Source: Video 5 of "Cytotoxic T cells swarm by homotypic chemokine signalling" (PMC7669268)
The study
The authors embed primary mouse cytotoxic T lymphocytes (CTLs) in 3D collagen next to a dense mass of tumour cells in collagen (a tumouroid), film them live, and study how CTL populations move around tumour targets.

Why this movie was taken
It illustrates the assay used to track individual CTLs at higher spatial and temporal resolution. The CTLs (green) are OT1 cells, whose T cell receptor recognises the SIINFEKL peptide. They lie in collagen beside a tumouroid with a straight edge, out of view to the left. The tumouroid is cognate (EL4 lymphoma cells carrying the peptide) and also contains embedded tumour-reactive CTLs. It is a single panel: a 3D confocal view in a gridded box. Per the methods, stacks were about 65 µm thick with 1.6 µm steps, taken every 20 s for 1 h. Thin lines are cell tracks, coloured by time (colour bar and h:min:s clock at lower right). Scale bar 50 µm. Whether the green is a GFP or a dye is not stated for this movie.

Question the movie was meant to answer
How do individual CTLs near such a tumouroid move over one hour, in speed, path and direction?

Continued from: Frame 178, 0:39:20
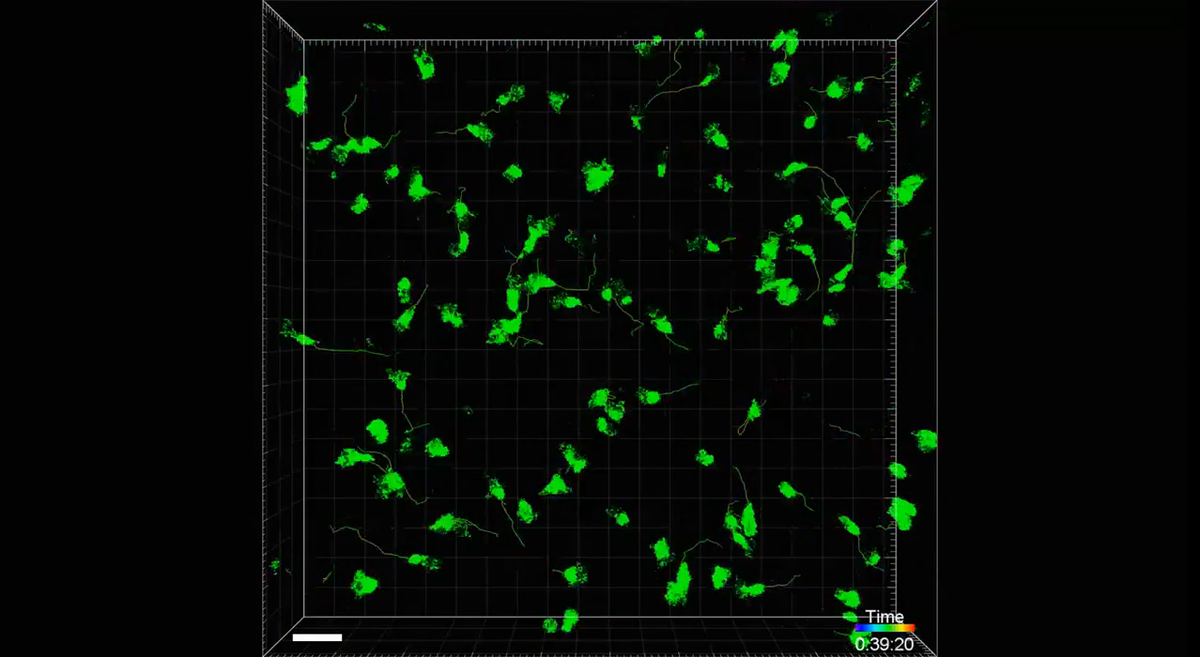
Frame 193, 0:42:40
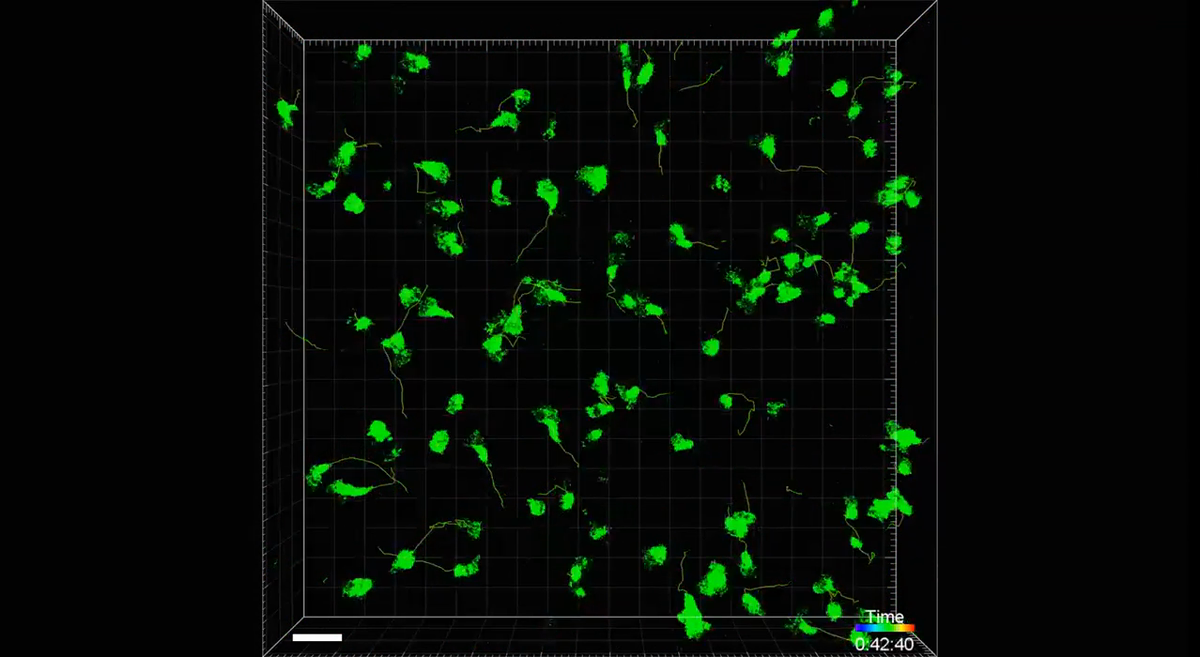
The CTLs keep crawling at 11-17 µm/min in the obvious runs, but one separation cautions against treating every speckled patch as a cell's front. In the lower left, a dense CTL runs about 58 µm (17 µm/min), leaving a speckled body behind it that stays nearly in place. The patch that looked like part of this cell is probably a second CTL, dim or deeper in the gel. By contrast, two neighbours nearer the centre move in parallel with their speckled ends leading, as expected for actin-driven fronts.

Between them and the stationary round CTL, a faint speck grows into a solid cell while moving little sideways. It is probably climbing into better view, so sideways displacement underestimates some cells' true travel.

Two CTLs meet head-on on the left around 40:40 and remain together, while the recurrent mass right of centre scatters again from about 41:20. Two lower-left cells go toward the tumouroid at about 12 µm/min and another goes away at 14. Across all separable cells, fast steps toward it still outnumber those away by more than two to one (36 against 15), so mixed individual headings sit on a shared lean.

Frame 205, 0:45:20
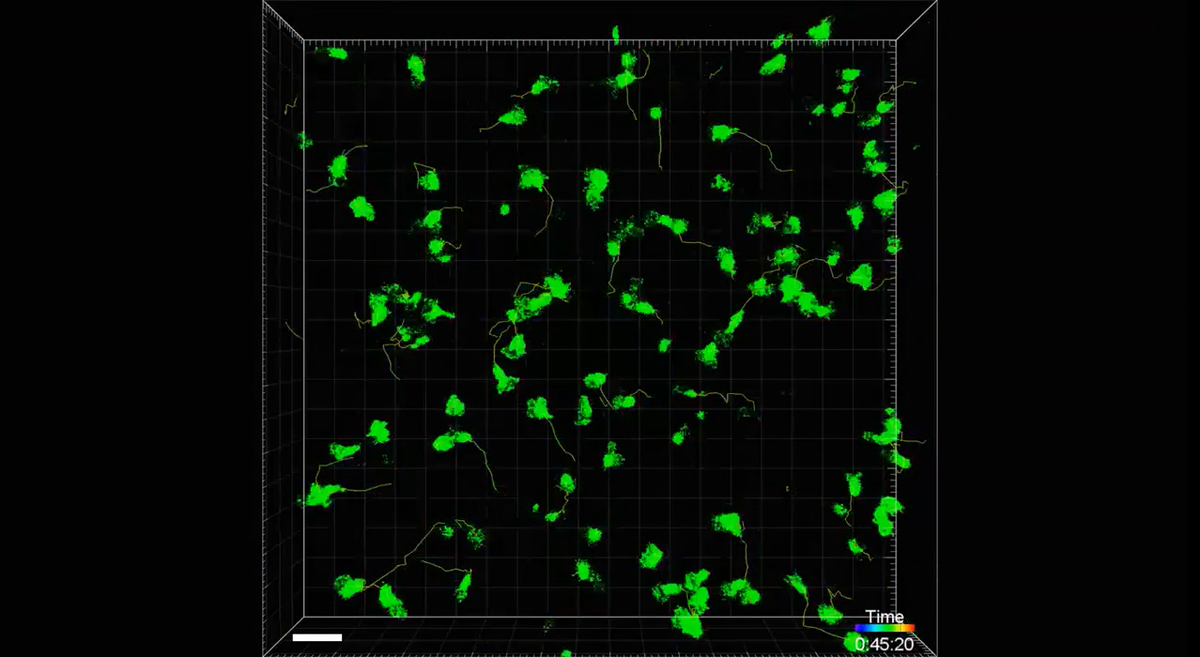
The CTLs keep migrating, but several runs now slow or end beside other cells. In the lower left, the two CTLs heading toward the tumouroid meet by about 44:00 and stay joined, their merged bodies creeping on that way. Above them, beside the stationary round CTL, a third CTL grows from specks from about 44:00 and shifts slightly toward the tumouroid; it is probably rising into the imaged depth. Nearby, a runner reaches a slower neighbour and the two soon separate, so which cell carries on is uncertain, even though a track links them.

The parallel neighbours slow to about 7-8 µm/min, one on reaching another CTL, the other without obvious contact, so pausing does not require touch. An upper CTL runs about 49 µm toward the tumouroid (18 µm/min), and it is typical: fast steps that way outnumber those away 28 to 8, a net movement of about 2 µm/min.

Right of centre the mass reassembles in an area crowded enough for chance meetings, while left of centre CTLs gather in a loose ring. One elongated cell shrinks to a compact dot without fragments, probably leaving the imaged depth.

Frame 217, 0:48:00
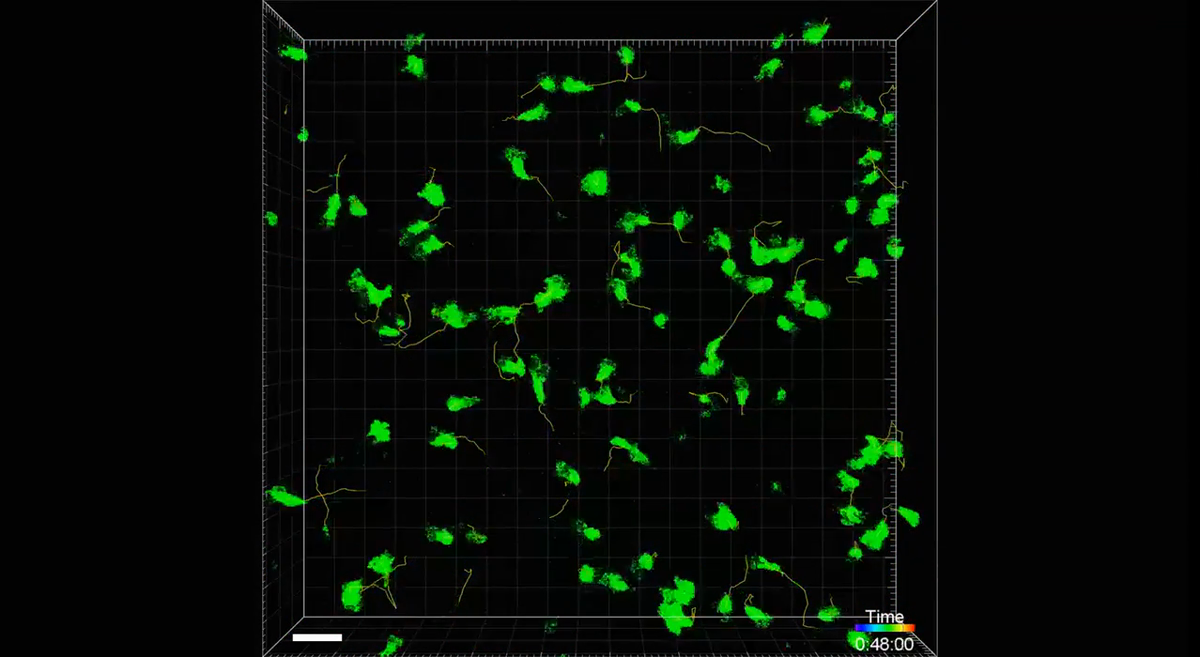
The CTLs keep crawling, and the lean toward the tumouroid seen over the last several minutes continues: fast steps that way outnumber those away 26 to 8. Near the top, one CTL covers about 48 µm toward it (18 µm/min) and reaches a neighbour that had come from the opposite side. Just below, a second advances at about 15, and a third turns from moving along the tumouroid edge to facing it. Still, one left-side CTL runs along the edge at about 17 µm/min, so the lean is a bias in the population, not a rule for each cell.

Polarity remains easily reset. In the lower left, a CTL stretches away by 46:00, then goes back about 45 µm in two minutes, its dense body gathering at the opposite end before the old end is drawn in, probably after rebuilding its front there.

Groups stay fluid: the loose ring opens and the mass right of centre loosens, while a new group forms just above. Nearby, a thin CTL draws up against a nearly stationary body; this could be two cells meeting or one retracting its rear. The round CTL stays put.

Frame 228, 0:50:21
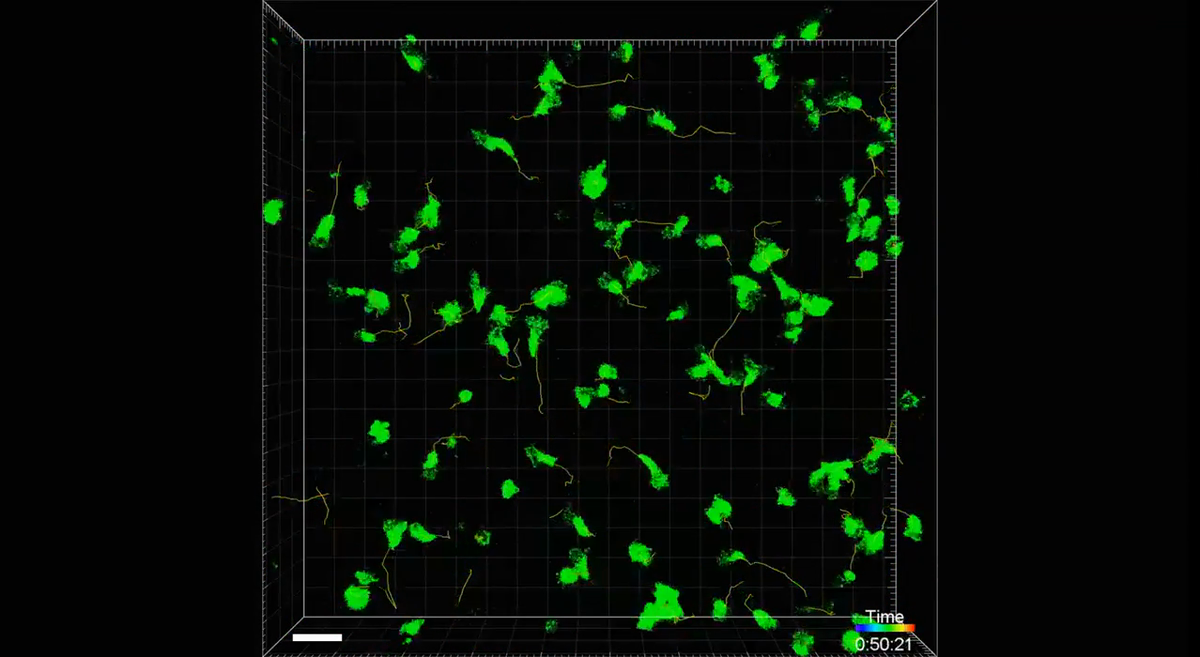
The CTLs keep crawling, obvious runners at roughly 12-17 µm/min, and the lean toward the tumouroid continues. Four CTLs, from the top to the lower edge, each gain about 28-35 µm that way, some clearly with the speckled front leading. A lower-left CTL leaves the field on the tumouroid side. Another runs away at about 12 and one travels along the edge at 17, but over all separable cells fast steps toward the tumouroid outnumber those away five to one (35 against 7). The bias is therefore real in this interval, though what guides it is not shown.

At the right edge, a broad mass, perhaps two CTLs, pulls free of its clump as the joining neck thins and parts by 50:21, consistent with rear adhesions releasing under contraction.

Right of centre, one CTL detaches from the mass and joins the pair below, while the runner left of it stalls and becomes bridged to a neighbour, by a protrusion or a small intervening cell.

The rounded upper-centre CTL stays put but extends a short tip, so stationary need not mean inactive.

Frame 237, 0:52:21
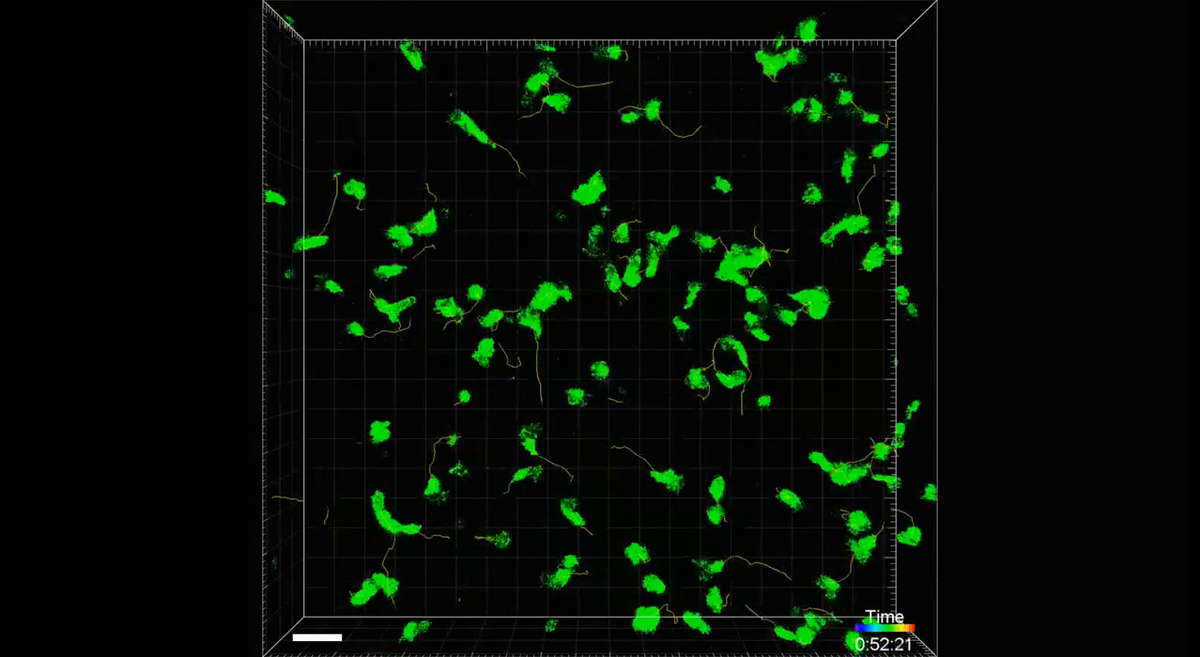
The CTLs keep crawling, and several bulky masses come apart into separate cells, so apparent size and stalling here often reflect contact or overlap. At the lower edge a large mass splits from about 51:00 into three CTLs, while an elongated body farther right parts into two.

Right of centre, the bridge seen last time resolves as a curved CTL, so an intervening cell is likelier than a protrusion. It swings away from the left-hand neighbour and lines up with another arching CTL around an unlabelled space, probably because both follow pores around a dense patch of collagen or an unseen obstacle. A small CTL also leaves this group at about 15 µm/min. Just above, two cells press into one mass while others string out below it.

The upper-left runner continues obliquely toward the tumouroid (13 µm/min), its tapered rear following, and a left-side CTL turns that way. Another near the centre moves away at about 9, so the lean remains modest.

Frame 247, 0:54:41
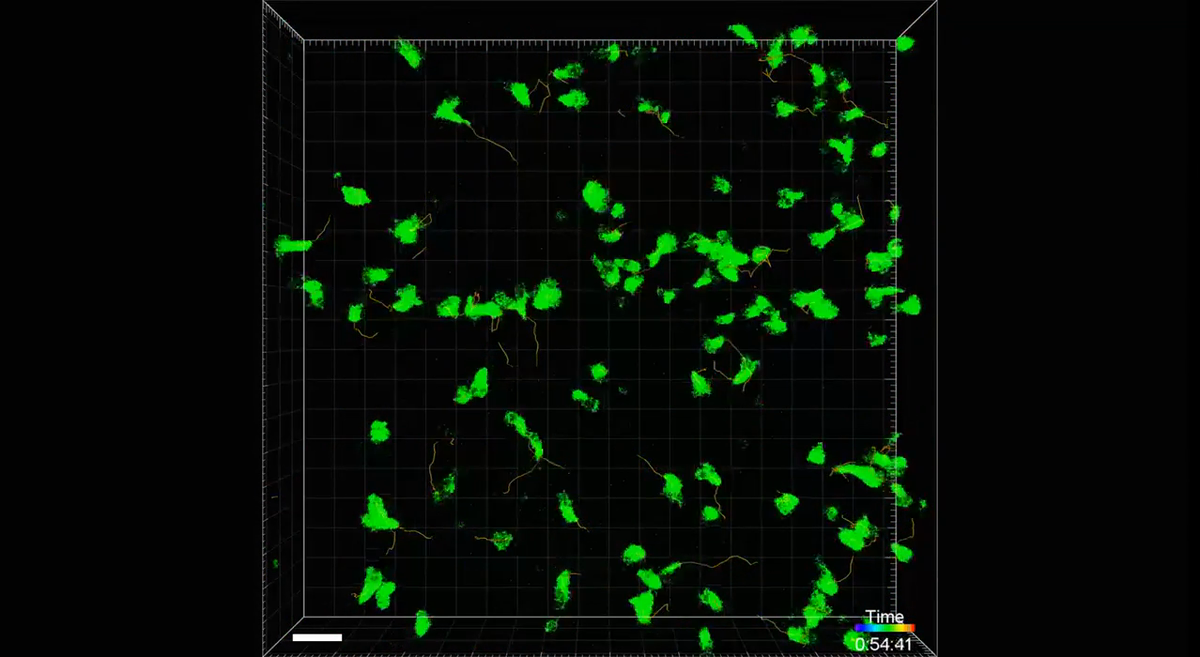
The CTLs keep crawling fast, and the two cells around the unlabelled space right of centre now support a physical guide there. Both move the same way round its rim: one crosses the upper edge and compacts, the other bends up the right side at about 8 µm/min, while the gap stays open. This fits pores skirting dense collagen or an unseen obstacle, though a cell-to-cell cue is possible.

Shared routes recur at lower left-centre, where a CTL closes about 30 µm (13 µm/min) and falls in behind a neighbour. Left of centre, CTLs gather into a row about 120 µm long.

The upper-left runner's front forks and slows while its tapered rear catches up, probably two fronts competing as contraction retracts the rear. Near the right edge, an elongated mass splits by 54:01, so it was probably two cells.

A thin lower CTL runs about 44 µm toward the tumouroid (19 µm/min), but an upper-right cell runs away, so the bias stays unproven.

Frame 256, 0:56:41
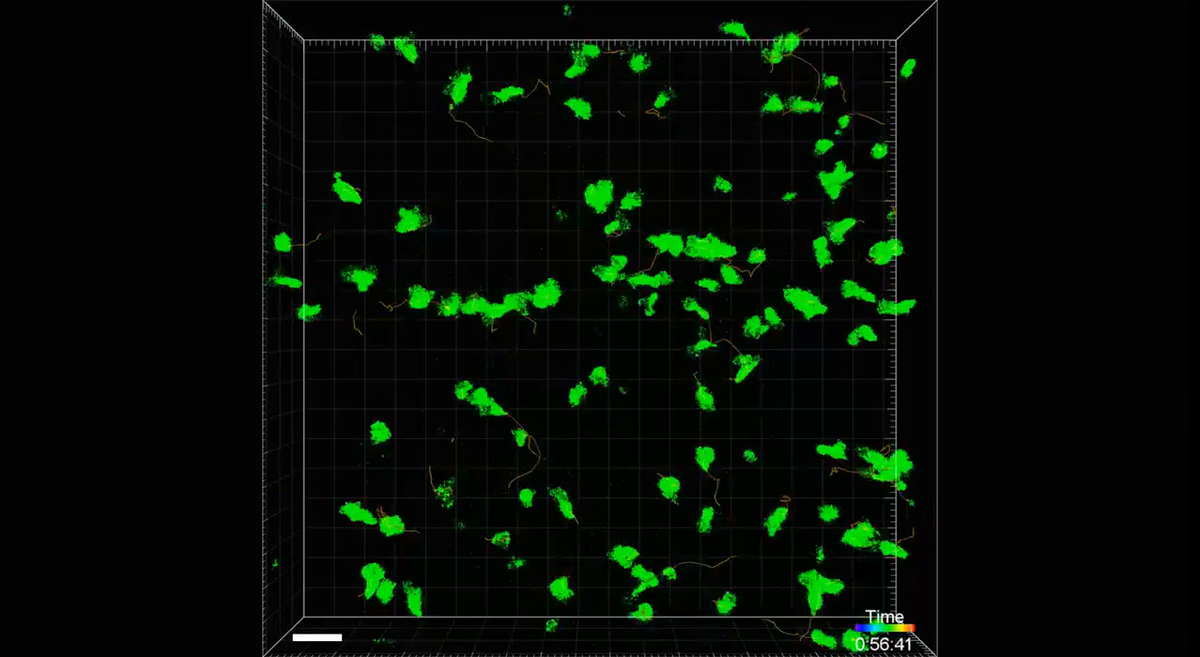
The CTLs keep crawling, but several runs now turn or stall. The upper-left runner resolves its forked front. The branch pointing along the tumouroid edge persists, the other collapses, and the body follows by about 25 µm with its narrow rear trailing, which supports competing actin-rich fronts. The thin lower CTL, which ran at 19 µm/min, stops and becomes compact beside neighbours, by pausing or by tilting in depth.

Around the unlabelled space, movement along the rim does not continue: the right-hand cell nearly stalls while the left-hand one heads off about 15 µm. The gap persists, so an obstacle remains possible, but my case for guidance is weaker.

At lower left-centre, a CTL advances about 30 µm toward the tumouroid and joins a pair. The row left of centre gains another cell, reaching roughly 150 µm. The mass right of centre sheds one CTL from its lower side, but a neighbour closes up to it, so together they form a dense bar about 90 µm long. By contrast, a bulky lower-left body separates into two CTLs. The round CTL stays put, and headings remain mixed.

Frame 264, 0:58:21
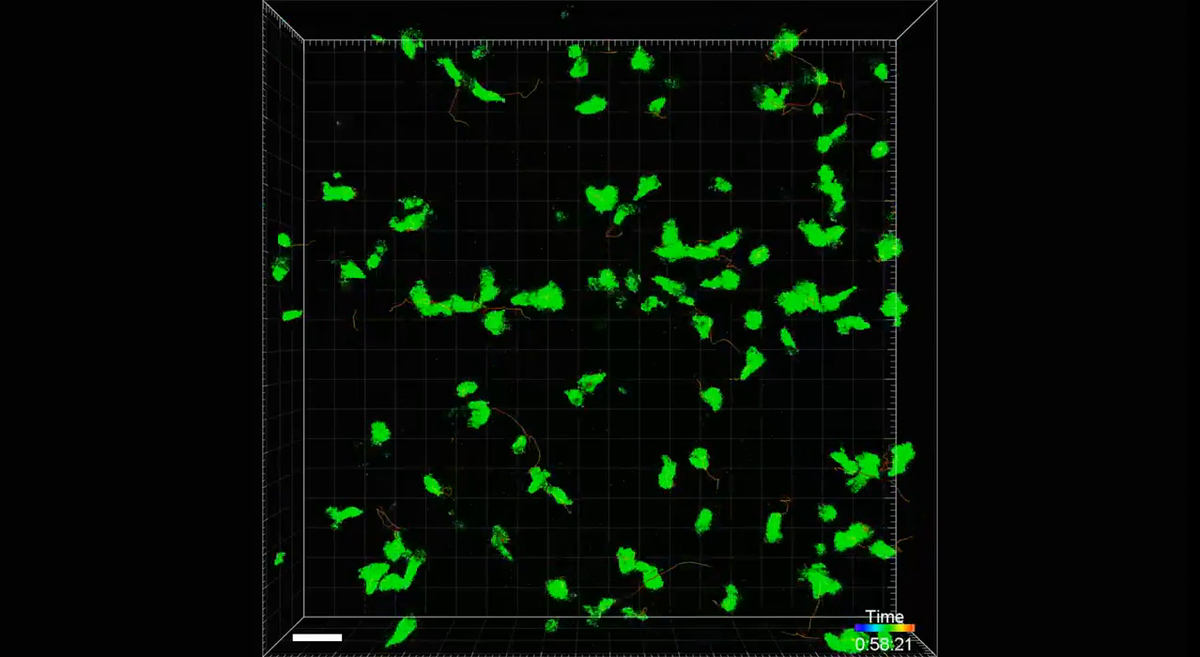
The CTLs keep crawling and regrouping, and their newest contacts form and break within 100 s. The long row left of centre opens into two groups by about 57:41 while a CTL drops out below it, so this row too was a temporary gathering.

Right of centre, a close pair separates. One CTL stays and rounds up, while the other leaves obliquely away from the tumouroid at about 16 µm/min, its speckled front leading. Farther right, another moves toward the tumouroid at about 14 and reaches a bulky neighbour with its narrow rear still trailing. At the upper left, a CTL heading that way meets the former forked runner, and both stretch into a touching line; overlap in depth could exaggerate the contact.

A small lower CTL right of centre fades without visible fragments, probably leaving the imaged depth. In the lower left, a CTL moves along the tumouroid edge and joins a growing cluster. The round CTL stays put, and headings remain mixed.

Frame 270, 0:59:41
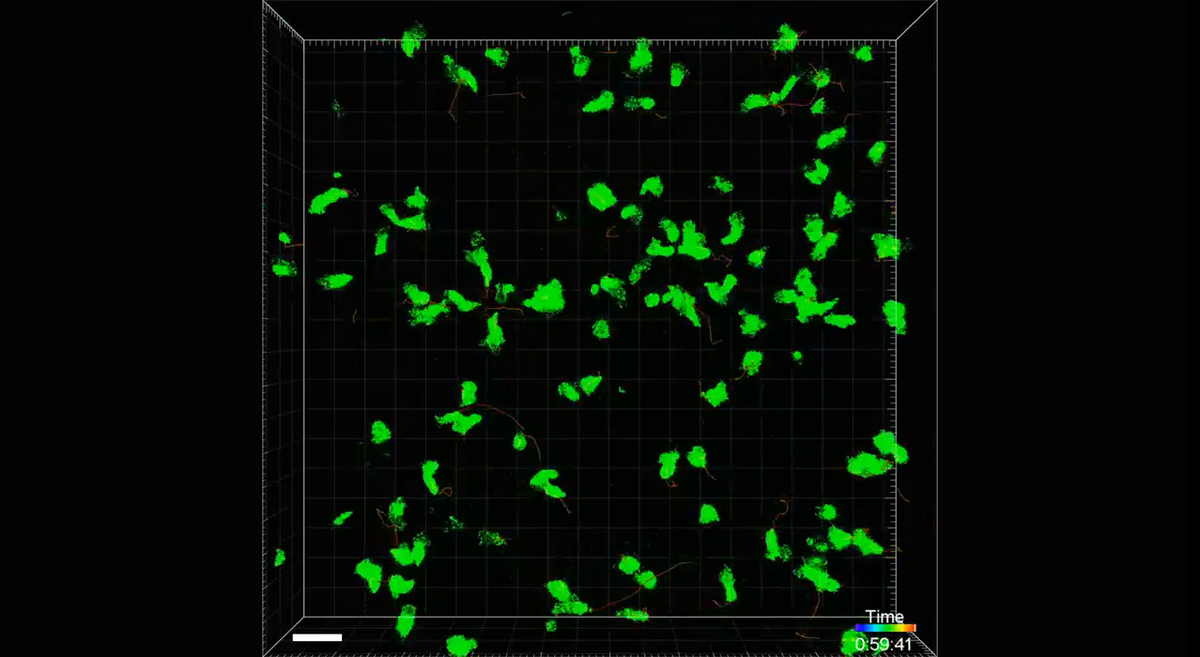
The CTLs end the hour still crawling, though more slowly than they began: the typical one-minute speed is now near 5-6 µm/min, against 7-8 at the start. The fast steps in this short interval nearly all head toward the tumouroid (13 against 1). At the lower edge, a CTL covers about 30 µm that way (above 20 µm/min) until it meets a neighbour. Another, left of centre, advances about 20 µm into the area its faint, speckled extension had occupied, as expected when an actin-rich front leads. Two CTLs on the far left go the same way.

Right of centre, the runner last seen leaving obliquely dwindles to a dot, probably leaving the imaged depth. Beside it, an elongated, nearly stationary CTL draws in its tapered rear and rounds up without touching a neighbour, so its polarity probably relaxed without contact.

Groups keep dissolving: the elongated mass above separates into several CTLs, as does much of the row left of centre. Across the hour, readily reset migration, mostly brief contacts and a modest lean toward the tumouroid are clear (fast steps 771 toward, 371 away); what causes the lean is not shown.

